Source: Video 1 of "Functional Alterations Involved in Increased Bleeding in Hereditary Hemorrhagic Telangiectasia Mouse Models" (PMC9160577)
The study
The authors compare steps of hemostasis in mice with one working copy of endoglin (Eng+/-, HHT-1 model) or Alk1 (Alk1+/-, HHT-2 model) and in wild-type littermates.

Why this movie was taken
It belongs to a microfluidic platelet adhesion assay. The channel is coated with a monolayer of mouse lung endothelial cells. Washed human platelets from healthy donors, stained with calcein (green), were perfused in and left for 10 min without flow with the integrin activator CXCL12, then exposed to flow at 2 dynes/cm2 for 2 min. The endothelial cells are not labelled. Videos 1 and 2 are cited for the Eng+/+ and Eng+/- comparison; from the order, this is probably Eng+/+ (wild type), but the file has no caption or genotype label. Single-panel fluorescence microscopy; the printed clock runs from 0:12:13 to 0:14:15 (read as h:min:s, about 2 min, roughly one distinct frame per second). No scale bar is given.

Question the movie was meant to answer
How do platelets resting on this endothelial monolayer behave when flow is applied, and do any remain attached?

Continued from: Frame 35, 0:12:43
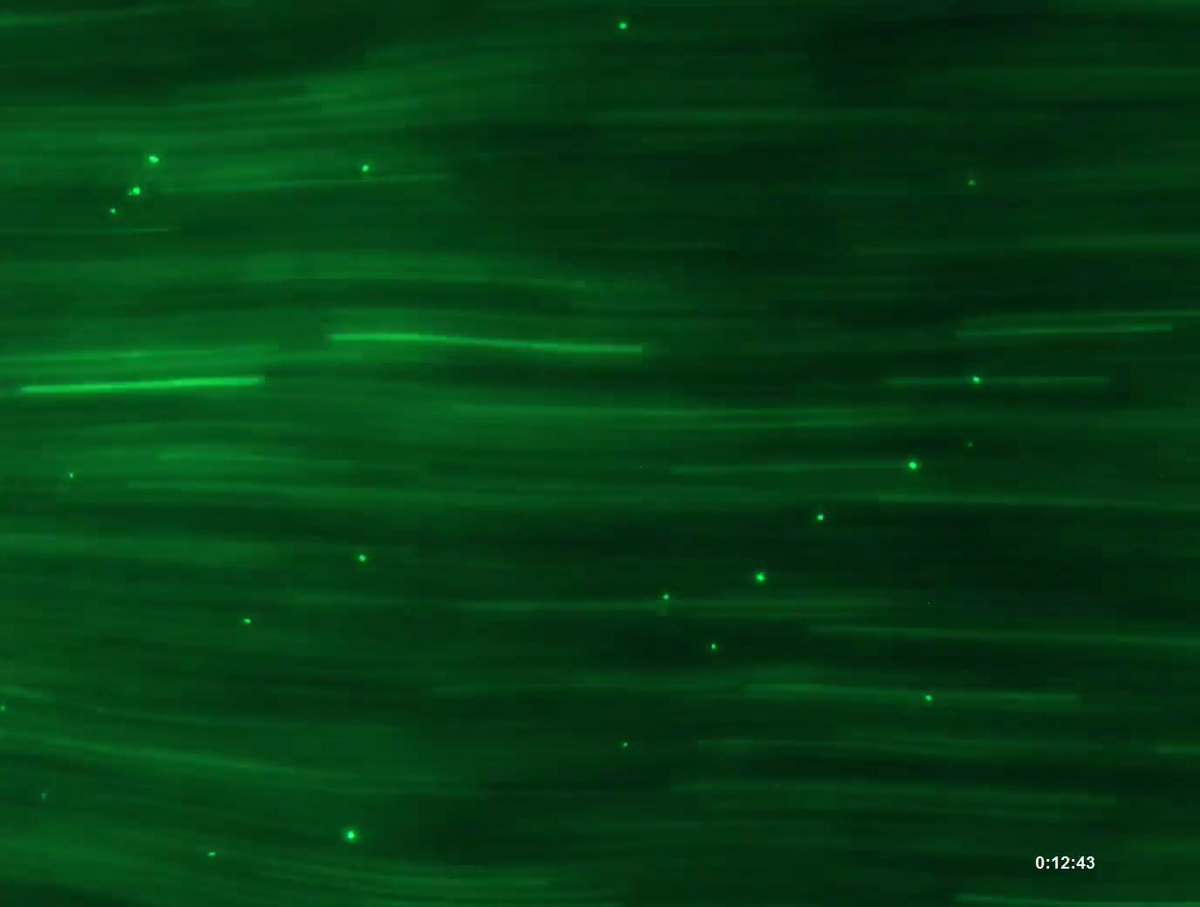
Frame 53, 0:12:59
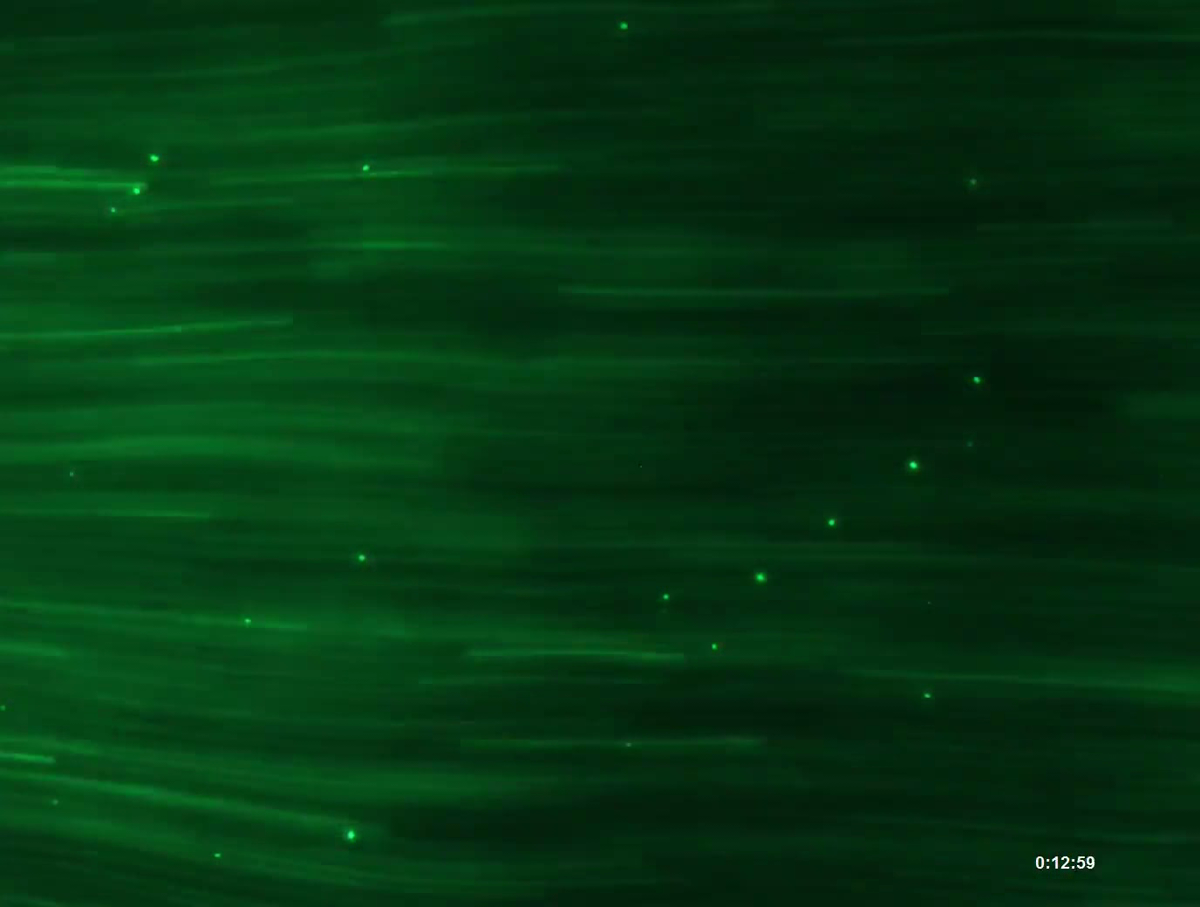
The surviving contacts hold for the full 16 seconds: all 23 or so platelets visible at 0:12:43 are still attached, and none has joined from the continuing stream. With two losses in the previous 13 seconds, the leak appears to have slowed, perhaps because the shortest-lived attachments have already failed, though counts this small could differ by chance.

Holding does not mean being fixed. A platelet right of centre stayed put until 0:12:48, shifted one to two diameters downstream by 0:12:51, then held still; a faint one at lower left made a similar step between 0:12:45 and 0:12:48. Another near the bottom crept about one diameter gradually. The step-and-stop pattern fits loss of some bonds, with the load passing to others or to new ones. Both steps also ran partly sideways to the flow, so these platelets may have pivoted around a remaining anchor. Unlike the lost creeper, neither sped up towards release.

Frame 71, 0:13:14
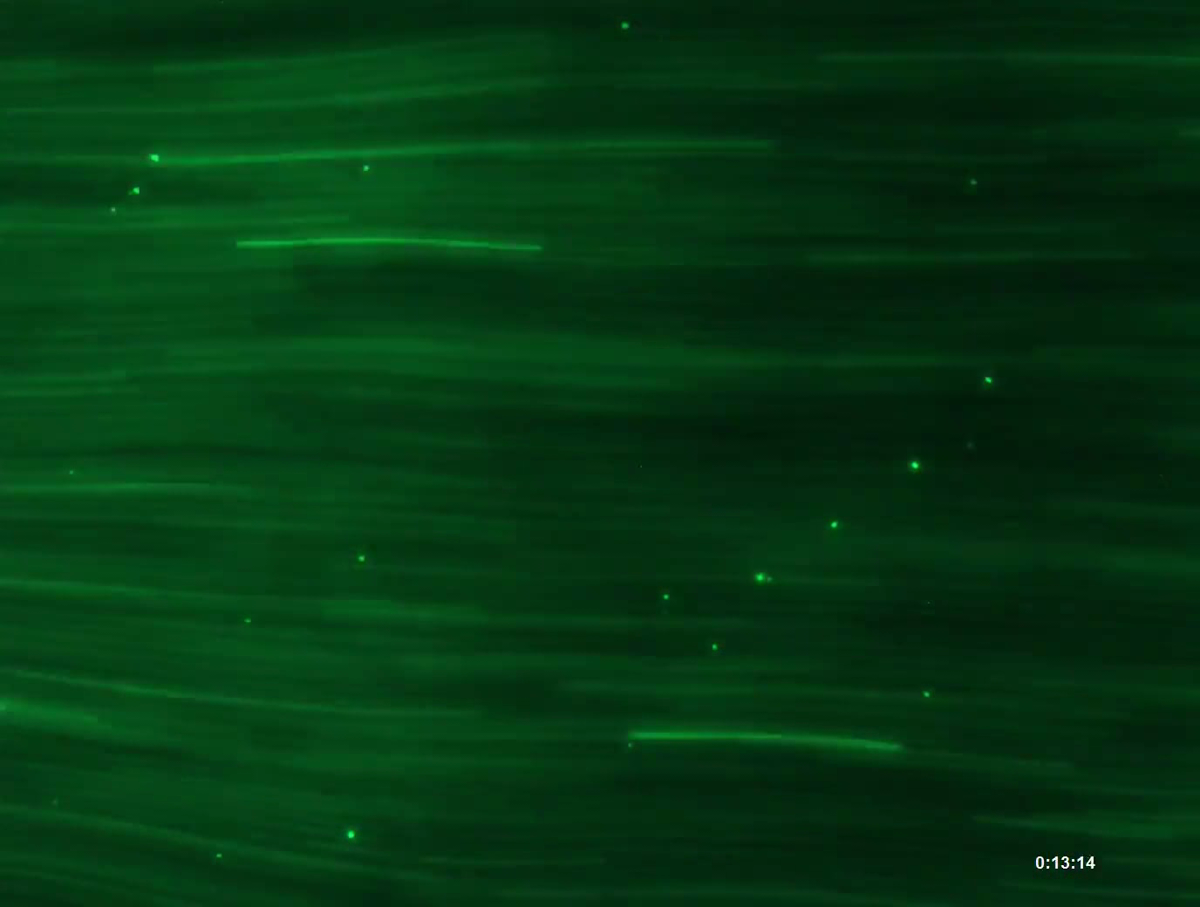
The endothelium is still keeping its platelets, but one long-stable contact has begun to yield. Every anchored platelet from 0:12:59 can be matched except one at the left edge, where a bright streak covers the site, so no loss is confirmed over these 15 seconds and the leak remains very slow. The platelet furthest right among the brighter ones held still until about 0:13:09, shifted about half a diameter by 0:13:12, then about another diameter by 0:13:14. Delayed, quickening movement under steady drag suggests that some of its bonds have failed and loaded the rest, though a tether being drawn out would look the same. The lost creeper also sped up before release, so this platelet may go next or catch again.

A tiny point now sits just downstream of an anchored platelet right of centre. It could be a platelet caught in its neighbour's sheltered wake, or part of that neighbour pulled out by flow; it must persist before it counts as capture.

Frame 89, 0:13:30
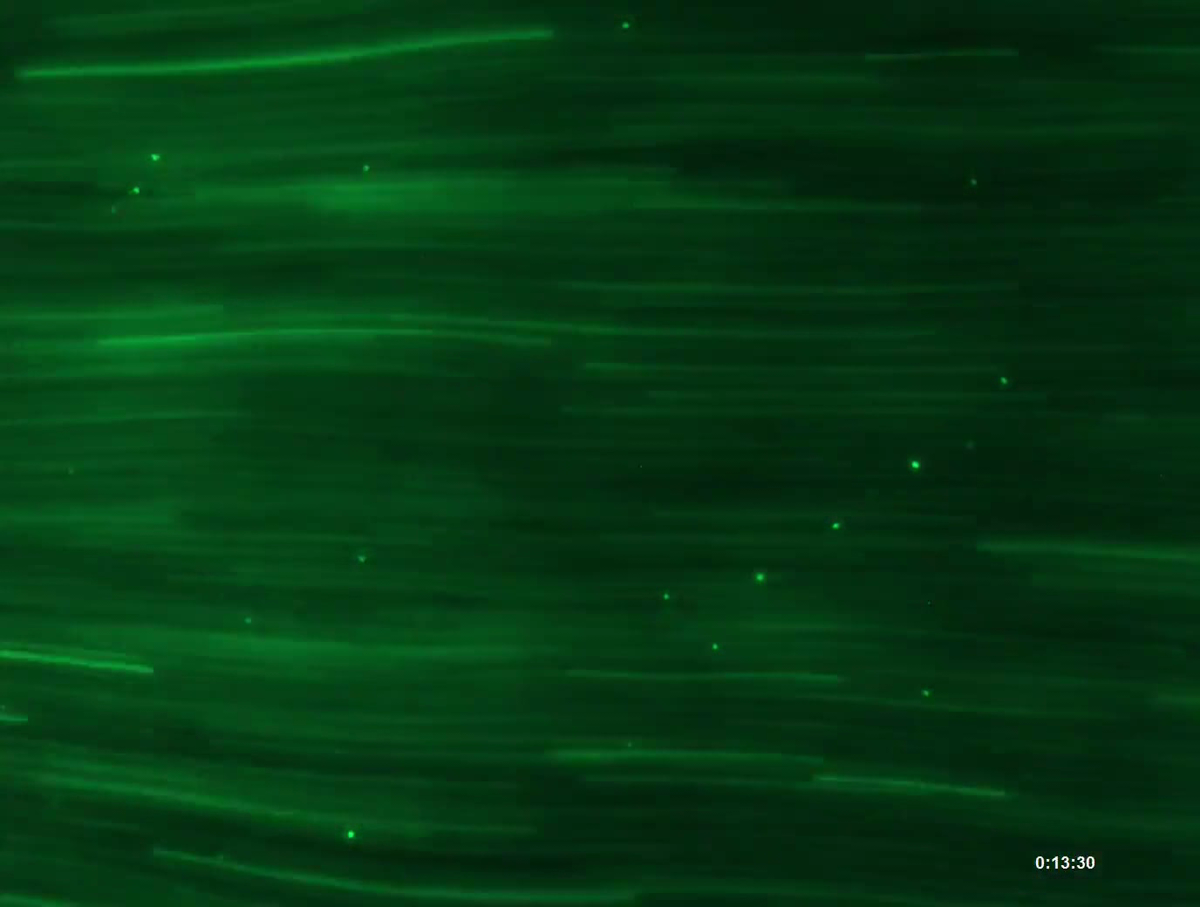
The platelet whose grip was yielding has been caught again, so quickening movement does not always end in release. The one furthest right among the brighter platelets crept downstream by another one to two diameters until about 0:13:22, then held still for eight seconds, still round. Drag has not visibly eased, so its remaining contacts probably gained support, either from new integrin bonds formed further along the endothelium or from a tether reaching full stretch.

The tiny point downstream of a platelet right of centre was gone by 0:13:17 while its neighbour stayed put. It therefore does not count as lasting capture; a briefly held platelet or a detached fragment would both fit.

The other clear anchored platelets kept their places. One faint platelet in the lower left corner cannot be made out now beside a passing streak, so its loss is unconfirmed. Platelets still stream past without lasting capture, suggesting that flow gives them too little contact time to bond as the resting ones did.

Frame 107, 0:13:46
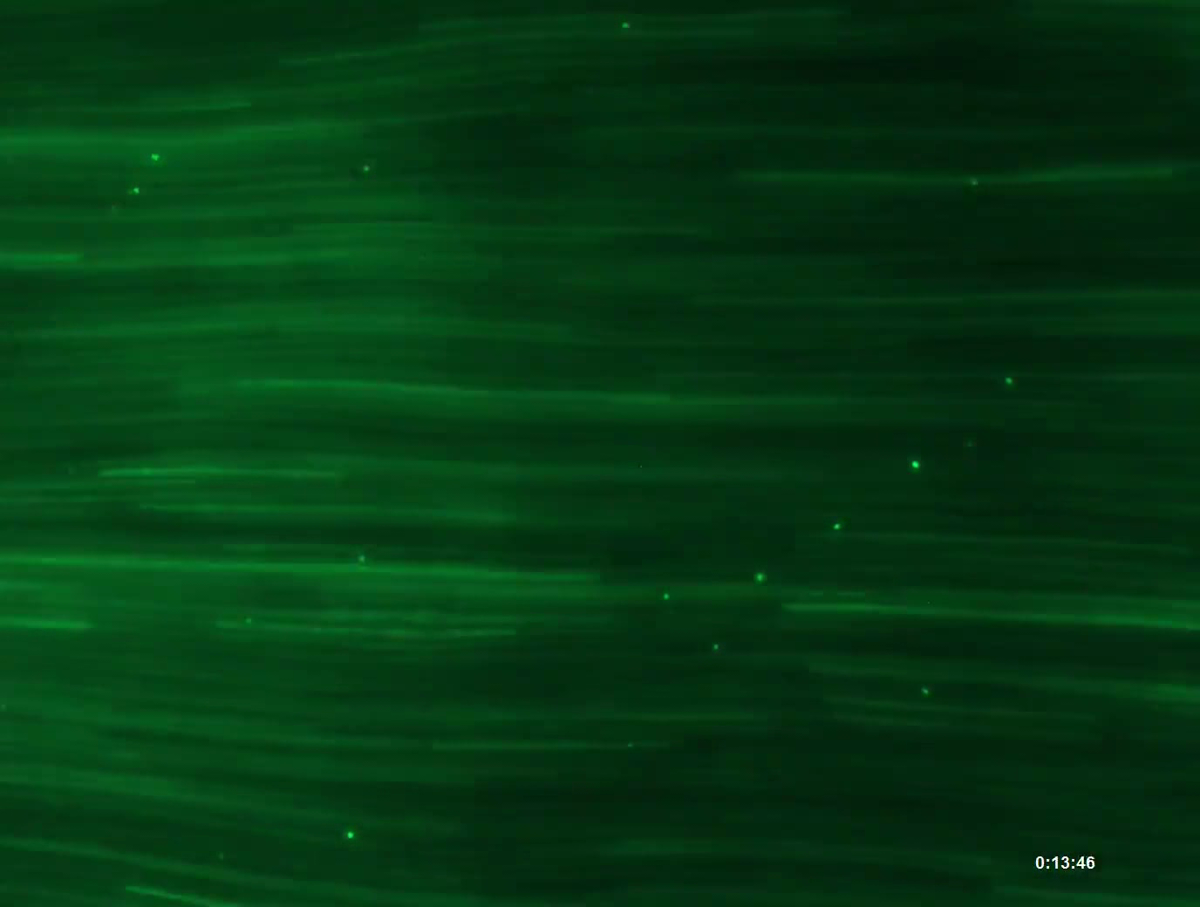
The endothelium loses no platelet that I can confirm over these 16 seconds, so the attached population has settled into very slow turnover. The faint platelet near the lower left corner stands clear again at its old site; my unconfirmed loss there was masking by a passing streak. Another faint one near the left edge was still present at 0:13:43, but is now hard to separate from passing material.

The platelet furthest right among the brighter ones, caught again about 0:13:22, held still until about 0:13:43, then slipped downstream by roughly half to one diameter, still round. Its second anchorage was therefore also temporary, probably because a few bonds failed and the rest took the load; some tether stretch remains possible.

Streaks still cross anchored platelets without dislodging them or visibly adding neighbours. Adhesion here therefore depends mostly on contacts made during the rest or in the first seconds of flow. Some anchored platelets were at their present sites before the flow came on, while others occupy spots that were empty then, so contact during the rest is not the only route.

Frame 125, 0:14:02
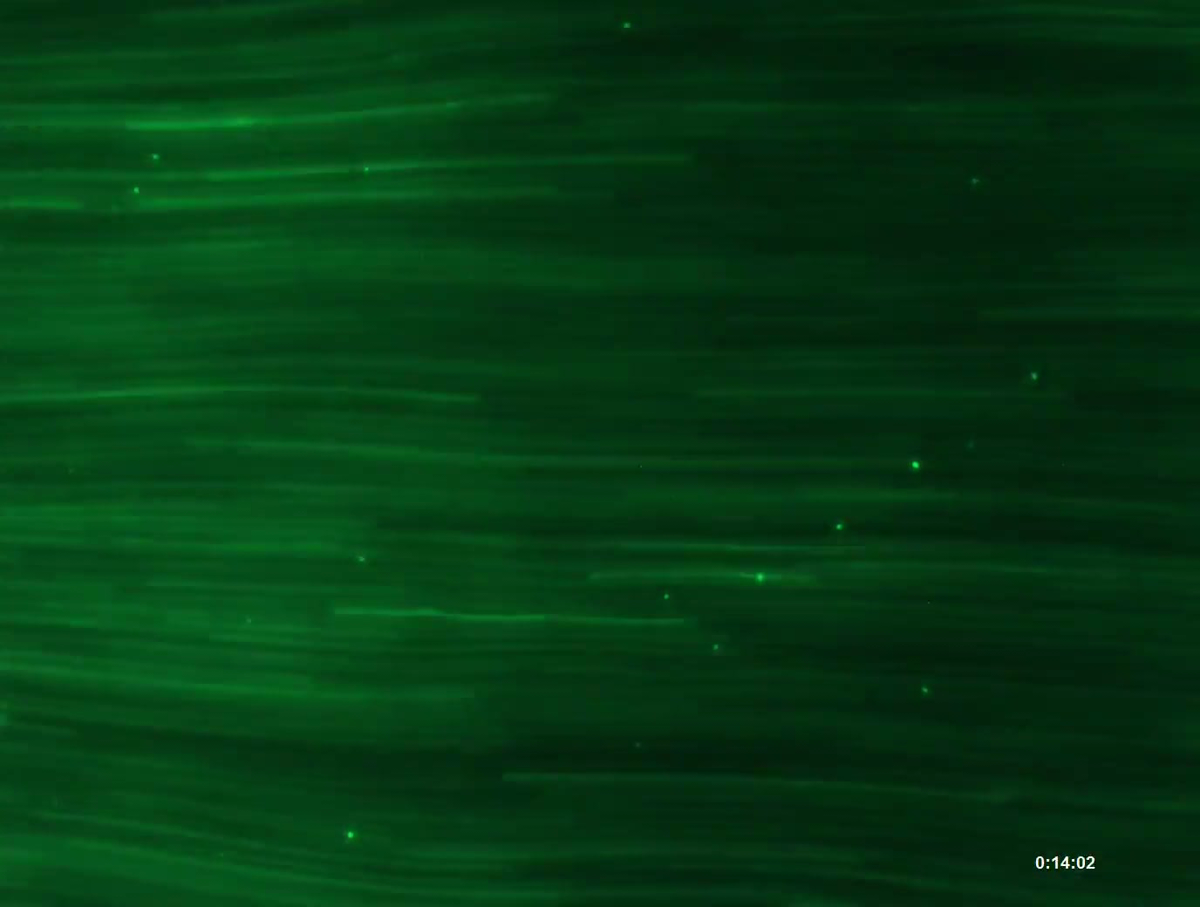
The endothelium keeps every platelet I can follow, and the only marked change is another slip and arrest by the least secure of the brighter ones. The one furthest right jumped nearly four diameters downstream within about a second of 0:13:46, then held still for the rest of the interval under continued flow. This was a second fast slip ending in a firm stop, so bonds failing and new ones forming further along now looks likelier than a single tether being drawn out, which should reach full stretch only once. A tether that itself re-anchors remains possible. A faint platelet near the bottom crept about one diameter without letting go.

The faint platelet near the left edge still seems to be at its old site, so I count no loss there. The lowest upper-left platelet was visible until 0:13:59 and is now overlain by a streak. Passing platelets still add no lasting attachment, so the endothelium permits long-lived adhesion at only a few sites.

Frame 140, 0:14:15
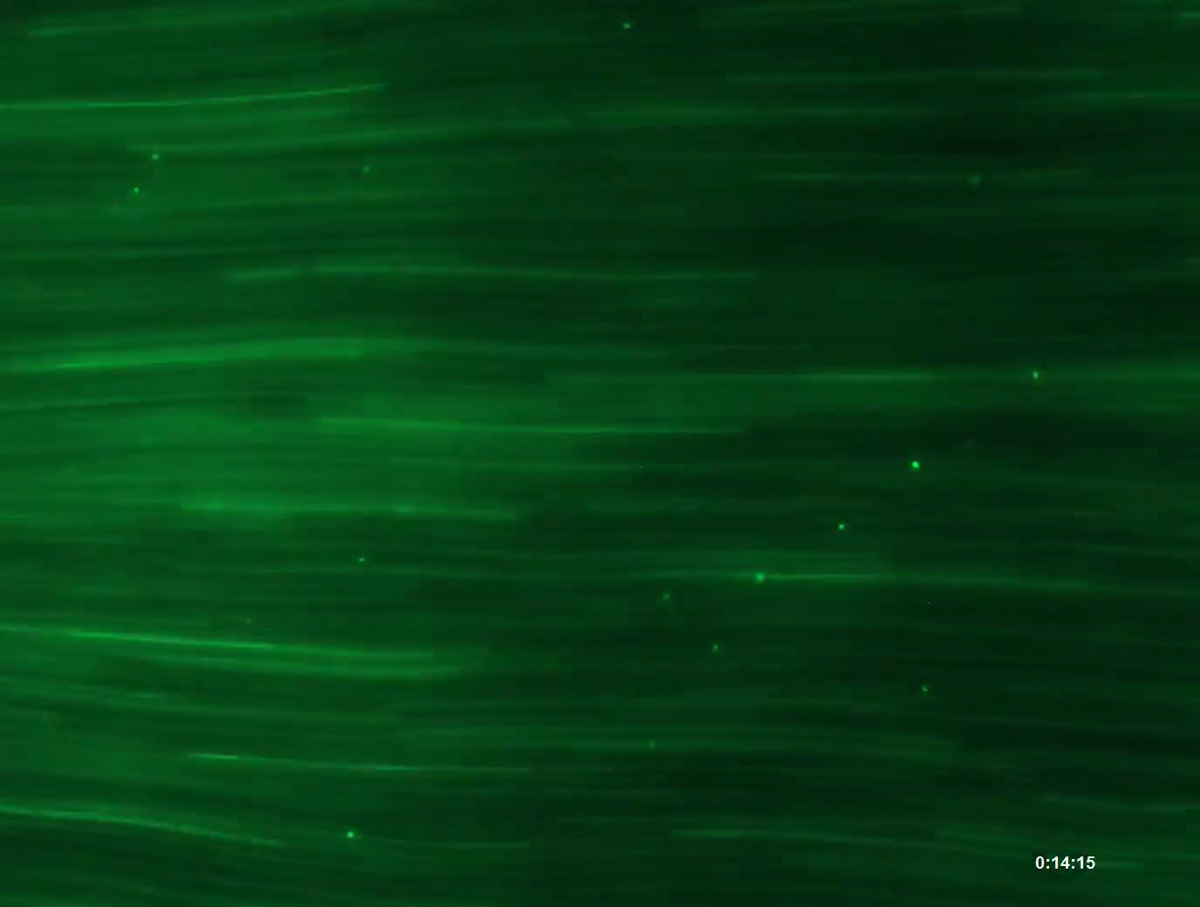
Two minutes of flow end with the endothelium still holding its small resistant population of platelets: I can confirm no loss or lasting capture in these last 13 seconds. The lowest upper-left platelet reappeared at 0:14:03, so it was only masked. The faint one at the left edge was last clear at 0:14:06 and is now lost in passing material, so its fate is open. The twice-slipped platelet furthest right has stayed within half a diameter, so its newest anchorage is holding. The faint platelet near the bottom crept gradually by about two diameters, fitting bond turnover or a slowly lengthening tether. One platelet right of centre has behaved differently: since about 0:12:43 it has inched roughly 1.5 diameters across the flow and slightly against it while neighbours stayed put. Drag cannot do that, so the endothelial cell beneath may be moving, or the platelet is pulling itself along.

Thousands of platelets rested here, and only about twenty remain, mostly survivors of the first seconds. The 10 min rest with CXCL12 therefore gave few contacts that could bear load, probably through clustered activated integrins. Whether endothelial endoglin supplied those contacts needs the comparison with the other genotype and integrin blocking.

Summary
Calcein-loaded human platelets rested on mouse lung endothelium with CXCL12, and flow then separated firmly held contacts from weak ones. Nearly 3,000 lay on the monolayer at 0:12:13. Between 0:12:13 and 0:12:14 almost the whole layer slid by nearly one platelet diameter while a few platelets stayed fixed, so most were already loose. By 0:12:15 most had let go and were streaming along the channel. Loss slowed within seconds, and by 0:12:21 about two dozen platelets held on against continuous drag. Traffic from upstream became much denser from about 0:12:24 and passed over with one identified loss, at the left edge, and no lasting capture. The abrupt darkening at 0:12:30 is mostly an imaging change, so it does not mark the end of that traffic.

Two more were lost by 0:12:43, one after creeping faster and one abruptly. Several others slipped downstream and held again, as expected if load-bearing bonds break and re-form, probably activated integrins on endothelial ligands. About 23 remained at 0:12:59. Close to 0:14:15, about 18 are clear and a couple more are barely visible; the missing faint ones may be lost, bleached or hidden.

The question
Mostly answered. When flow starts, nearly all resting platelets leave the endothelium within about a second (0:12:13 to 0:12:15), and a small minority, under 1%, stays attached for the two minutes. The frames at 0:12:19, 0:12:59 and 0:14:15 show many of the same platelets at or near the same sites, while others stream past. Sustained attachment is clear; its exact final number is not.

The movie does not show which molecules hold the platelets, whether CXCL12 was needed, or whether endothelial endoglin matters. Earlier work on human endothelium, with the same 2 min at 2 dynes/cm², found that CXCL12 raised the number of flow-resistant platelets about 2.5- to 3.5-fold and that platelet αIIbβ3 can bind endoglin [PMC5843676]. Without a genotype label, the Eng+/- counterpart or integrin blocking, this movie cannot test those points.

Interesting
1. Attached platelets move in different ways. The one furthest right among the brighter ones slipped around 0:13:14 and jumped nearly four diameters just after 0:13:46, then held to the end. One at lower centre was drawn upstream in shrinking steps between 0:12:18 and 0:12:21, as a recoiling tether or contraction would do. Another inched across and slightly against the flow for 90 s, perhaps carried by the endothelial cell beneath. The movements are certain, the mechanisms only moderately so. Higher-magnification imaging of labelled platelet membrane and endothelial borders, with integrin blocking, would separate them.

2. Platelets arriving in established flow were rarely caught. One appeared at an empty spot at 0:12:18 and held about 18 s; a dim point, a small platelet or fragment, appeared near the centre at 0:12:20 and lasted more than a minute. Stable adhesion may need prolonged contact, or only rare endothelial sites may be adhesive, and many platelets may pass above the surface. Vary the rest time, stop and restart flow, and label endothelial ligands.

3. Attached platelets faded to roughly 10 to 90% of their 0:12:31 calcein signal by the end, generally most on the brightly lit upstream side, without blurring, while passing platelets did not fade. Photobleaching is therefore the likeliest cause, not focus drift; calcein leakage from activated platelets could add to it. A second dye, annexin V and a no-flow illumination control would tell.

